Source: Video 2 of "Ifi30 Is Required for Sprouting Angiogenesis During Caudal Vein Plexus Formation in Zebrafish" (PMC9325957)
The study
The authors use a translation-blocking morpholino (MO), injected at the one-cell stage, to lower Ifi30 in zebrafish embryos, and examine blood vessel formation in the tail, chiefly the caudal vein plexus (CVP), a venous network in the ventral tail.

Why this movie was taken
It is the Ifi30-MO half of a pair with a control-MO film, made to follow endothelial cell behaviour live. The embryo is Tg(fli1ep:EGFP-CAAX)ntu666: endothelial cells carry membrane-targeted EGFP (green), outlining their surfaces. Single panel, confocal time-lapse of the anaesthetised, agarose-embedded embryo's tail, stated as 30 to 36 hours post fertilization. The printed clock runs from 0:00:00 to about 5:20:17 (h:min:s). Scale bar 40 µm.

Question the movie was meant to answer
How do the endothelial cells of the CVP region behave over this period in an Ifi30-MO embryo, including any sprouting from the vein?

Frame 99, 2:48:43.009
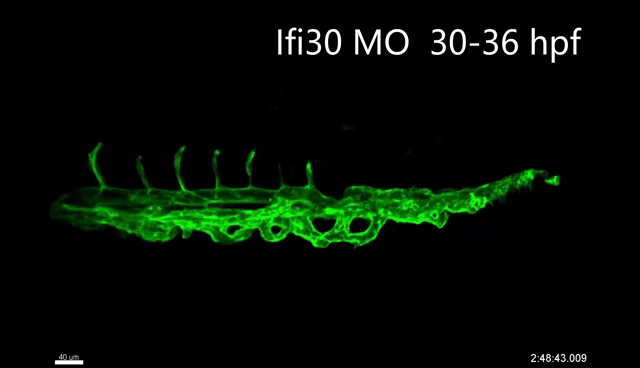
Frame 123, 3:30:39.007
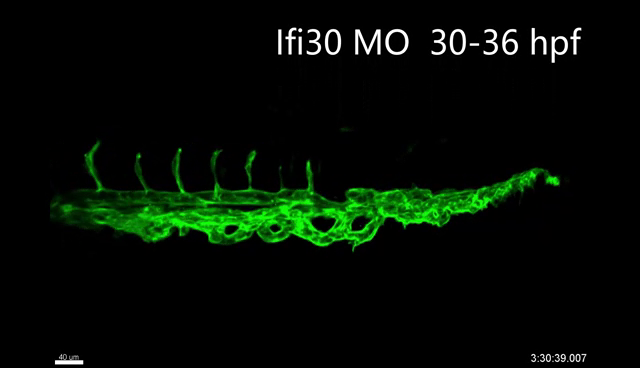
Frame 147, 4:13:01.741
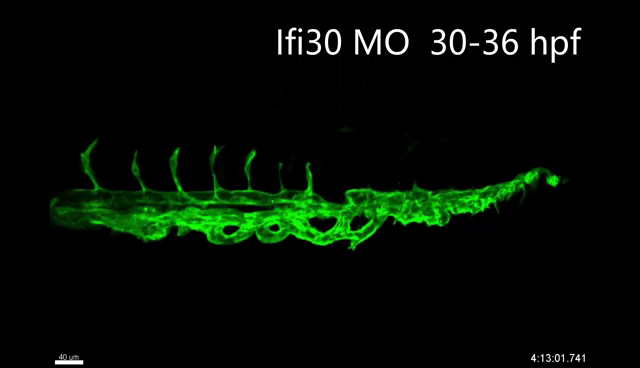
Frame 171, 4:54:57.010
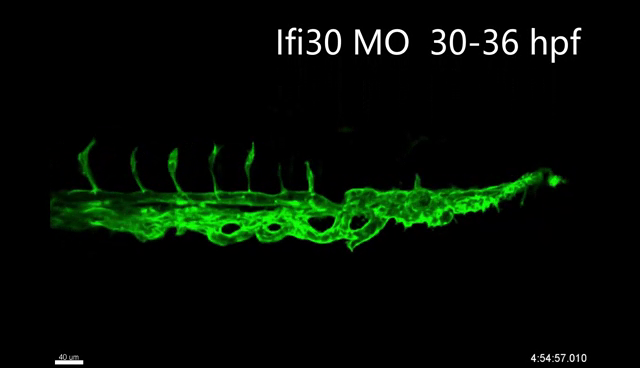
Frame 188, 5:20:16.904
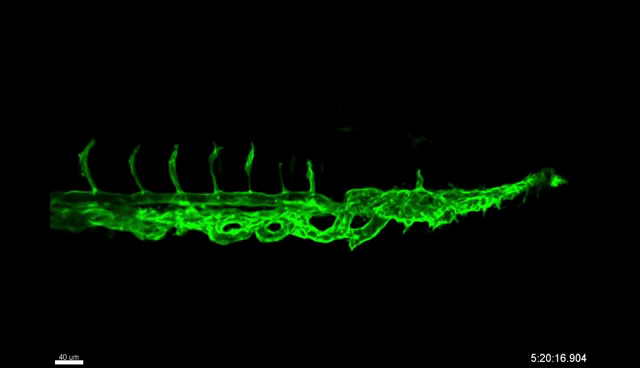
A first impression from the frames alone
A new dorsal sprout rises out of head-to-tail order, leaving an unsprouted gap of about three segment spacings. Seen: early sprouts stand at fairly regular spacing along the aorta. The process that appears about 3:30 and grows to the end stands roughly three such spacings tailward of the tailmost early sprout, and no clear dorsal sprout fills the interval. Established: intersegmental vessels normally form in head-to-tail sequence, about one per somite boundary on each side. Inference: the skipped stretch coincides with the dip in the vessel roof, so the endothelium there may lack dorsal aortic cells able to sprout, while cells beyond it still respond to dorsal cues. That points to a local defect and is harder to explain by a uniform delay. Far-side or deep sprouts hidden in the projection are the main alternative, and the process could be a long protrusion that is not a vessel.

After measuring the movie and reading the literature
A late tail vessel sprout skips several segments
In the one zebrafish embryo filmed after blocking the gene ifi30, a new upward vessel sprout grew in the tail two or three body segments beyond the last earlier sprout, leaving a stretch with only tiny bumps, while the one control embryo filled its tail segments with no such gap.

Three tests that would settle this could not be run: somite outlines, an arterial marker, and more embryos. Everything below rests on 1 morphant and 1 control film.

In a zebrafish tail, sprouts rise from the aorta at segment boundaries, normally in head-to-tail order (established knowledge). In the control the three tailmost sprouts start one after another at neighbouring positions, and no segment is skipped. Order of height is not perfect: the tailmost briefly equals or exceeds its neighbour.

The Ifi30-morpholino embryo differs. Early sprouts stand 28-38 px apart, ending at about 310 px. Nothing tall follows for 106 px (about 150 um). Then a process at about 415 px, clear by frame 120, grows to 20 px (about 29 um) by frame 188 without retracting. Two or three boundaries were passed over. The observation is confirmed.

The gap is not quite empty. Bumps of 2-5 px come up near 366 and 392 px, the first partly sinking back, and a 7 px one at 450 px. They fit a 28 px grid, though this was noticed afterwards. At the end, dim far-side sprouts are visible just headward while the gap reads near zero, but that check works only late, and black is clipped.

The interpretation is partly supported. The roof dip deepens mostly before the sprout appears, but it covers about one segment, 318-345 px. Further unsprouted positions lie on a high, continuous roof, so missing aortic cells at the dip cannot explain the whole gap. A dim sprout at 283 px, headward of the dip, also rises later than its tailward neighbour, though depth may contribute. Irregular timing is thus not confined to the dip. Patchy failure or delay across a disturbed tail fits best. Its cause, whether Ifi30 loss, morpholino toxicity or mounting, is untested. A noisy general delay, or a non-vessel process touching the dim cell above it, remains possible.

The paper uses the film for ventral sprouts only and says intersegmental vessels were slightly affected. Some morphant stills show uneven or missing vessels; others look ordered, and one control still has a wide interval. Figure S2, showing this time-lapse, could not be displayed. The nearest paper opened, on Mtmr8, already links missing intersegmental vessels with an interrupted aorta. What is left is a time-lapse view of one tail sprout starting beyond a skipped stretch: a new case of a known kind.

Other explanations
1. General delay with noisy start times and no local lesion (about 0.2). For: this embryo is behind control everywhere; bumps at about 392 and 450 rise late; the 283 px sprout is late too; the control has a brief small inversion. Against: a smooth delay alone does not give a 20 px sprout beyond segments showing 2-4 px. Further imaging could show the gap filling, which would favour this rival.
2. Sprouts in the gap too deep or clipped to see (about 0.1). For: black is clipped to 0 and a far-side sprout at 320 px stays invisible until about frame 124. Against: at the end two dim far-side sprouts show and the gap does not.
3. Not a vessel but a long protrusion or adhering cell (about 0.1). For: no lumen or marker; a dim branched cell lies 30-50 px above it from mid-film. Against: thick base and growth over about 2 h.
4. Injury, mounting or morpholino toxicity that displaced the roof: a possible cause of the leading explanation; one embryo cannot separate it from a specific Ifi30 effect.
5. Drift, focus or duplicated frames: rejected. Neighbours stay sharp and move a few px while growth spans many time points.

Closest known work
Nearest: PMC2944161 (Mtmr8; opened). Morphants lose intersegmental vessels to varying number, with a reduced and interrupted dorsal aorta and a narrower tail plexus. Same: missing vessels together with an irregular aorta. Different: gene, trunk rather than tail, no sprouting order in the passages read. Left as new: only the time-lapse view of a tail sprout starting beyond a skipped stretch, in one embryo.
PMC9325957 (source; opened): slight ISV/DLAV defects; no skipped segments or order.
PMC6451255 (Clec14a; opened): delayed, partial, truncated or missing ISVs; no later out-of-order sprout in the passages read.
PMC9775176 (Gtpbp1l; opened): ISV and CVP defects together; no order or gap.
PMC7653363 (Slc39a5; opened): CVP delayed, ISVs near normal; a contrast.
PMC6737902 (opened): early differences among normal ISVs, about artery/vein fate.
PMC11441982 (Akt; opened): aorta defect with normal ISV growth.
PMC5297789 and PMC4144922: search results only, not opened.

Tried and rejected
The first roof trace was unreliable for dim or tall, closely spaced sprouts; heights come from the baseline method. In a check control windows around 336-392 px mix near- and far-side sprouts, so only the three tailmost are used for order. My earlier statement that control heights fall steadily tailward was too strong and is withdrawn. The grid fit of the bumps was after the fact and is only a hint. The hidden-sprout check works only late in the film. The worry that this is the control film is removed by the captions: 'Ifi30 MO' in the supplied frames, 'Ctrl' in the other. Searches found no direct report, within openly licensed titles and abstracts.

